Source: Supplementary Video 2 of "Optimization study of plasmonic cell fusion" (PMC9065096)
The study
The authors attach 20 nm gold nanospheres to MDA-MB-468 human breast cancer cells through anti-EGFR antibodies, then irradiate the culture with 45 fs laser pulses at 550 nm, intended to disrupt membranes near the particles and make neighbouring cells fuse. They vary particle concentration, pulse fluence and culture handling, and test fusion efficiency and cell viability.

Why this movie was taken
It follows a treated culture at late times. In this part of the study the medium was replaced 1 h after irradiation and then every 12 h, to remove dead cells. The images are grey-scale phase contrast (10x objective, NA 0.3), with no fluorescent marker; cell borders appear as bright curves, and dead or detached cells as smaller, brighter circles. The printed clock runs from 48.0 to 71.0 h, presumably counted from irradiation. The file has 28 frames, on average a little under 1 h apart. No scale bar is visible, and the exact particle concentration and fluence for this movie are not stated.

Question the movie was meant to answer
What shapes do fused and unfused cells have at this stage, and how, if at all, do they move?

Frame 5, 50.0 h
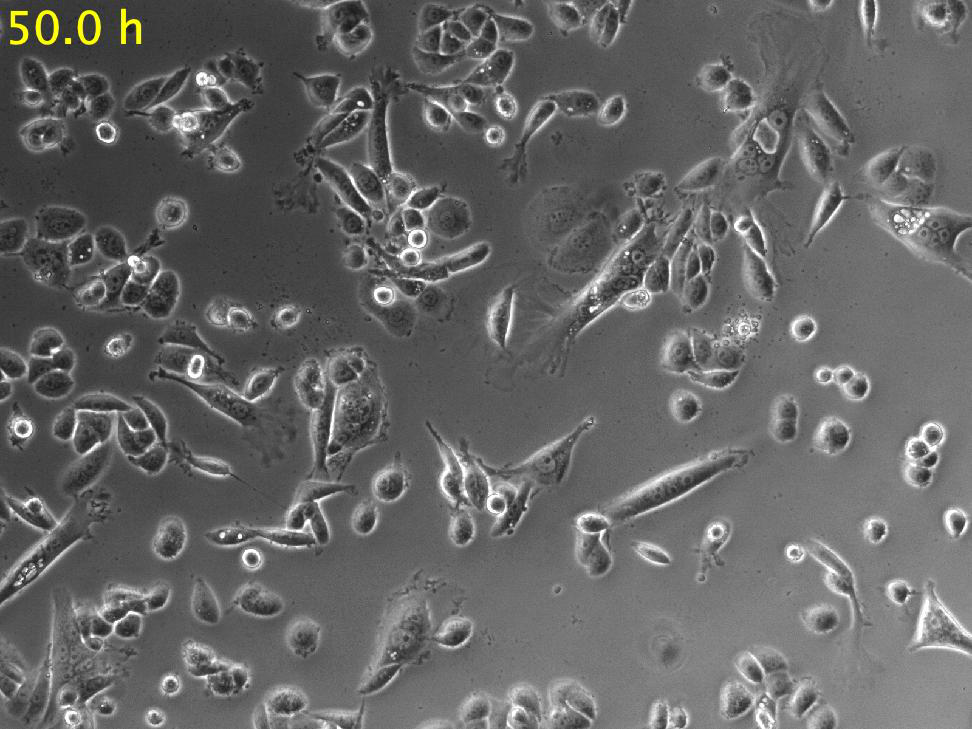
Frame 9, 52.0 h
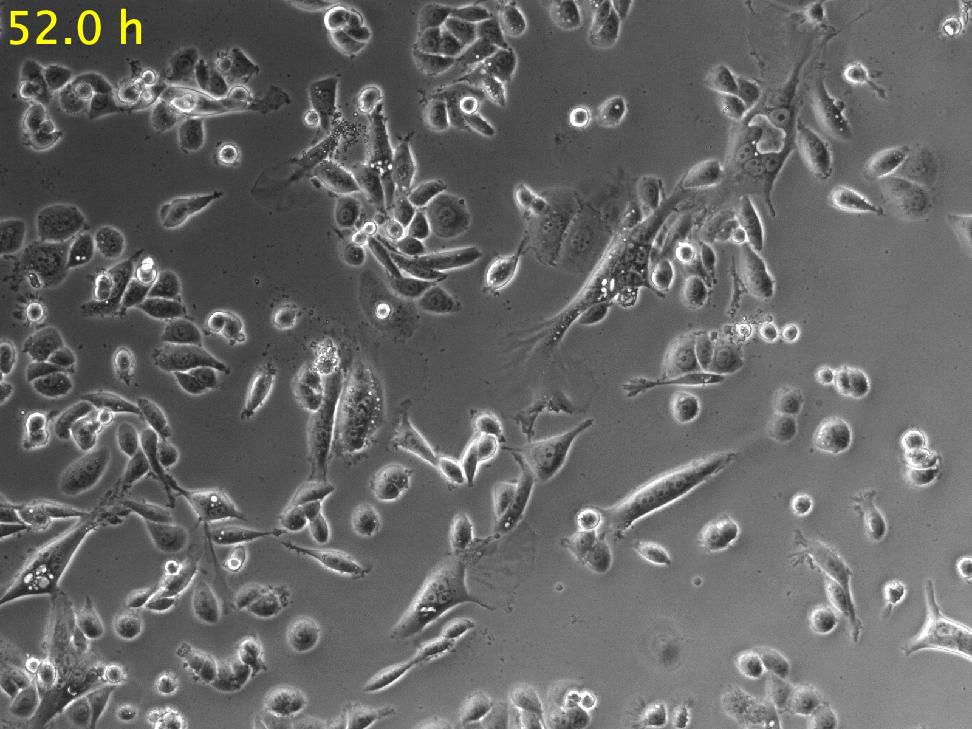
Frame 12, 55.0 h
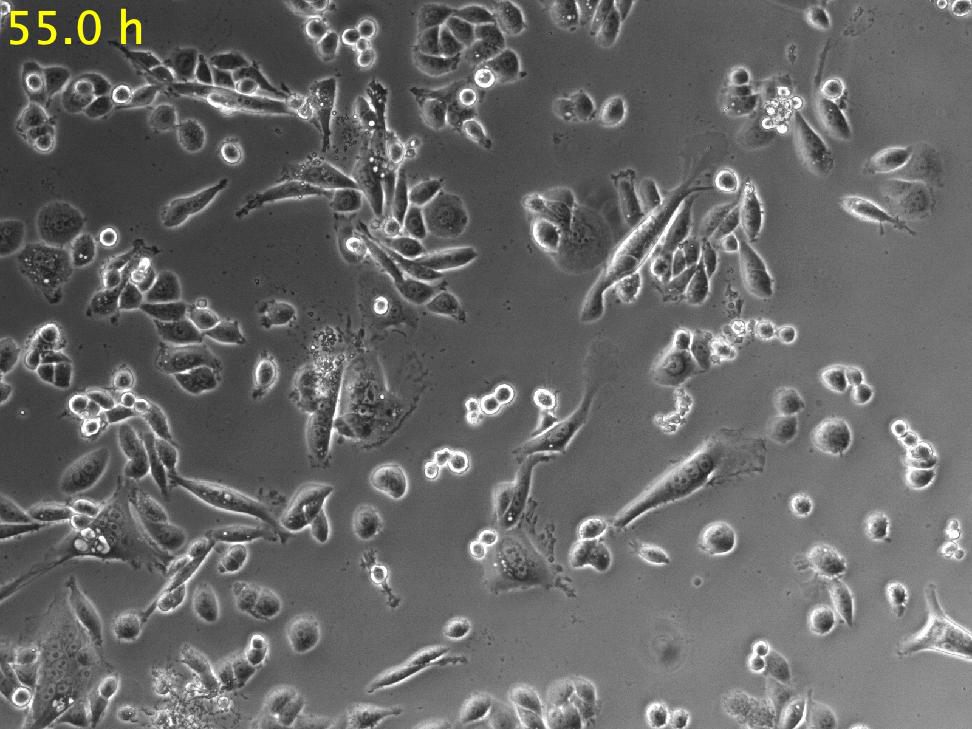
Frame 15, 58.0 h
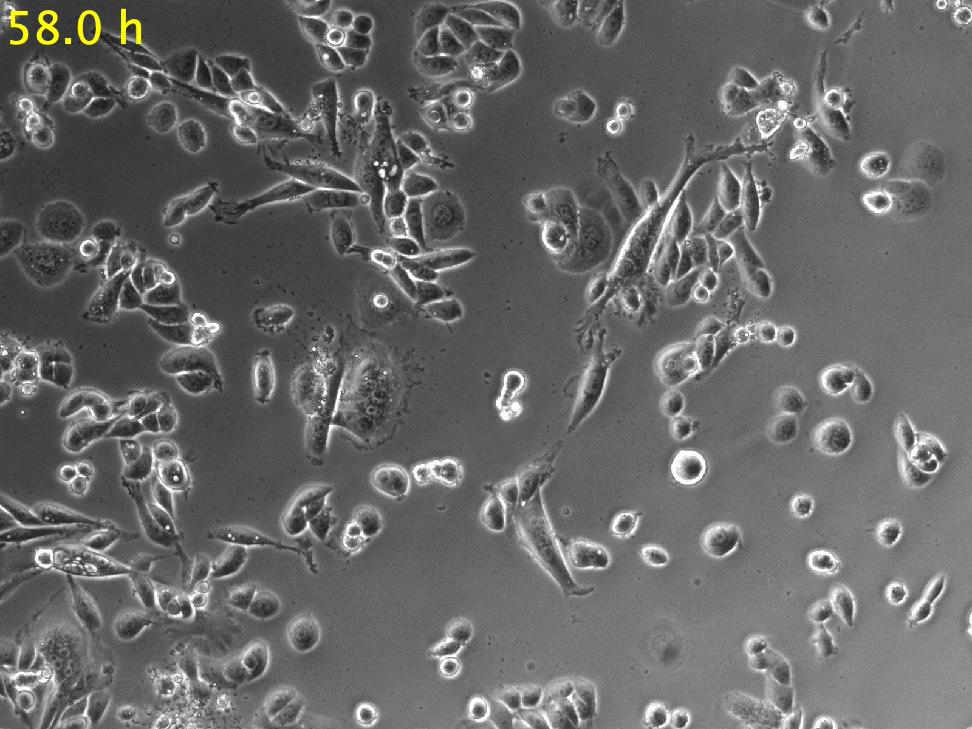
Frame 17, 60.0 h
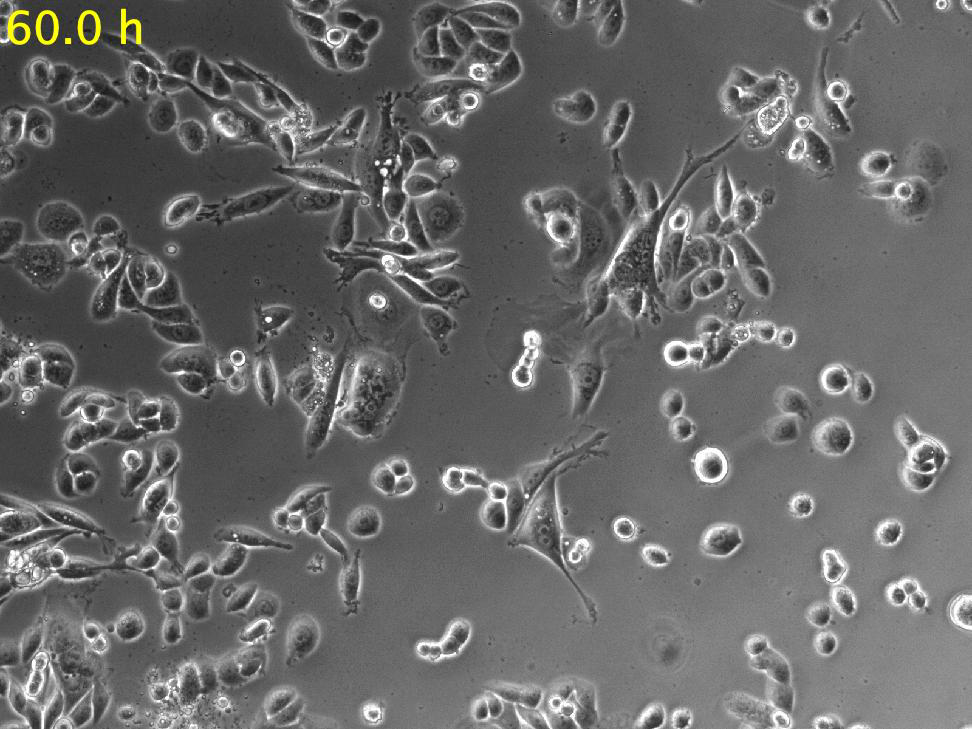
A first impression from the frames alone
The bright body inside the branched giant may be an enclosed cell that outlives its host. Seen: the branched giant holds one large, sharply outlined, polygonal bright body through 53.0 h. The giant is a blebbing heap by 54.0 h. From about 57.0 to 60.0 h a bright, angular body lies at nearly the same place within the surviving island. Inference: the body may be a living cell inside the giant (entosis or another cell-in-cell state) that was released when the host died, not a fluid vacuole. Known: cell-in-cell structures occur in breast cancer and can cause multinucleation by blocking cytokinesis, so they could mimic fusion. The frames at 54 to 56 h are too cluttered to prove continuity.

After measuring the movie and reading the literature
A fluid-filled opening, not a swallowed cell
The sharply outlined body in one fused giant cancer cell looks like a hole or fluid pocket that grows and changes shape until the giant collapses, and the bright object seen there later is probably the giant's shrunken remains rather than a freed inner cell.

The first reader proposed that a bright body in the branched giant was a living, enclosed cell that survived its host. One inclusion in one giant is all there is to judge. Without a membrane dye, tracer or z-stack, nobody can say from this movie whether it is open to the medium.

The body is real and present in 10 of 10 frames from 48.0 to 53.0 h, next to at least four nuclei. Its traced area rises from about 345 px at 48.5 h to 713-756 px at 52-53 h, beyond a tracing error of 30-40 px. Only the outline is bright. The core is close to empty glass and has no visible nucleus, although host nucleoli are crisp.

The most telling test is the phase-contrast halo. Around a cell, the dark side of the bright rim lies inside. In the inclusion, 70-100% of the hand-drawn contour is darker outside, in every frame. An automated version found it in four frames (66-74%). Among 547 other closed-contour detections, counted with repeats, the median was 21%; only five reached 66%. Four of those five look like pockets of medium between cells. So the inclusion groups with gaps, not cells.

Three measurements qualify this. The core is slightly darker and more textured than true gaps, and dark material crosses it at 51-51.5 h; a vacuole, or a hole spanned by thin cytoplasm, fits better than a clean hole. The polarity is also shared by the late granular body in frames 14 and 17, so it does not by itself identify fluid. The notched outline with an inward lobe favours free cell edges. I therefore leave hole against vacuole nearly open.

The giant collapses between 53 and 54 h. The angular body at 57-60 h leads back to the heap: blebs at 54-55 h, granular triangle at 56 h, compact mass by 57 h. It is bright and granular, unlike the inclusion. By 61 h it rounds and darkens, so a recovering fragment or neighbouring cell is possible. Nothing shows it came from inside the inclusion.

The paper prints the inclusion, uncommented, in Fig. 4. Its text never mentions holes, vacuoles or cell-in-cell states. The 72 h Calcein panel cannot settle the body's fate. Figs 3 and 5 do not show the event.

The nearest known result is the endothelial macroaperture; release of entotic cells is also known. The claim of a cell outliving its host should be dropped.

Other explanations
A. Living cell inside the giant, later released (entosis): about 4%. For: same place, changing outline, and a later body that rounds and darkens. Against: reversed halo in 10 of 10 frames, background-like core, no nucleus; the later body differs in texture.

B. Fluid vacuole or macropinosome: about 40%. For: core darker and more textured than true gaps; starts small and bright; a nearby giant has bright vacuoles (frames 3-6). Against: notched outline with inward lobe.

C. Emptied entotic vacuole: about 3%. For: would be optically thin. Against: it grows and no corpse is seen inside.

D. Gap between overlapping cells: counted with the hole. No boundary is seen running from it across the giant, but a thin overlap could be missed.

E. Late body is a neighbouring cell or surviving giant fragment: about 25%. For: rounding and darkening by 61 h among attached cells. Against: granular refractile phase at 56-60 h.

F. Drift, focus or splicing: excluded.

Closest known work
PMC5490010 (opened), nearest: transendothelial macroapertures, proven through-holes up to about 10 um radius that reseal by membrane extensions. Same: an enclosed aperture with moving edges. Differs: endothelial, toxin-induced, actin-labelled. Left as new: only a possible single example in a laser-fused cancer giant, openness unproven.

PMC9102690 (opened), entosis review: inner cells may stay viable and 12-18% are released. Same: enclosed body, possible release. Differs: no nucleus and a reversed halo here.

PMC8185649 (opened, passages): WAVE complex and lamellipodial closure of transcellular holes. Same: protrusion into a hole. Differs: a molecular study in other cells.

PMC10418304 (not opened; abstract): entosis fate in breast cancer tissue.

PMC9065096: source. Searches on plasmonic fusion with vacuoles or cell-in-cell and on holes in syncytia gave no direct match in open-access titles and abstracts.

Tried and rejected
Watershed and threshold segmentation of the inclusion leaked in frames 7-10 and were replaced by hand outlines with a jitter test. A first aperture search missed the object in several frames, so it is not proof of absence. A first automated polarity run crashed; the second gave false high values for plain cells because contour orientation was computed wrongly; it was discarded, fixed and self-tested at four positions. Circular 'nucleus', 'spindle' and 'cytoplasm' patches crossed halos and are not used. The frame 16 hand-drawn gap was too small (polarity 0.46, one core pixel) and did not behave as a hole; the four larger gaps of a check replace it. A link to a medium change near 60-61 h is speculation and was dropped.

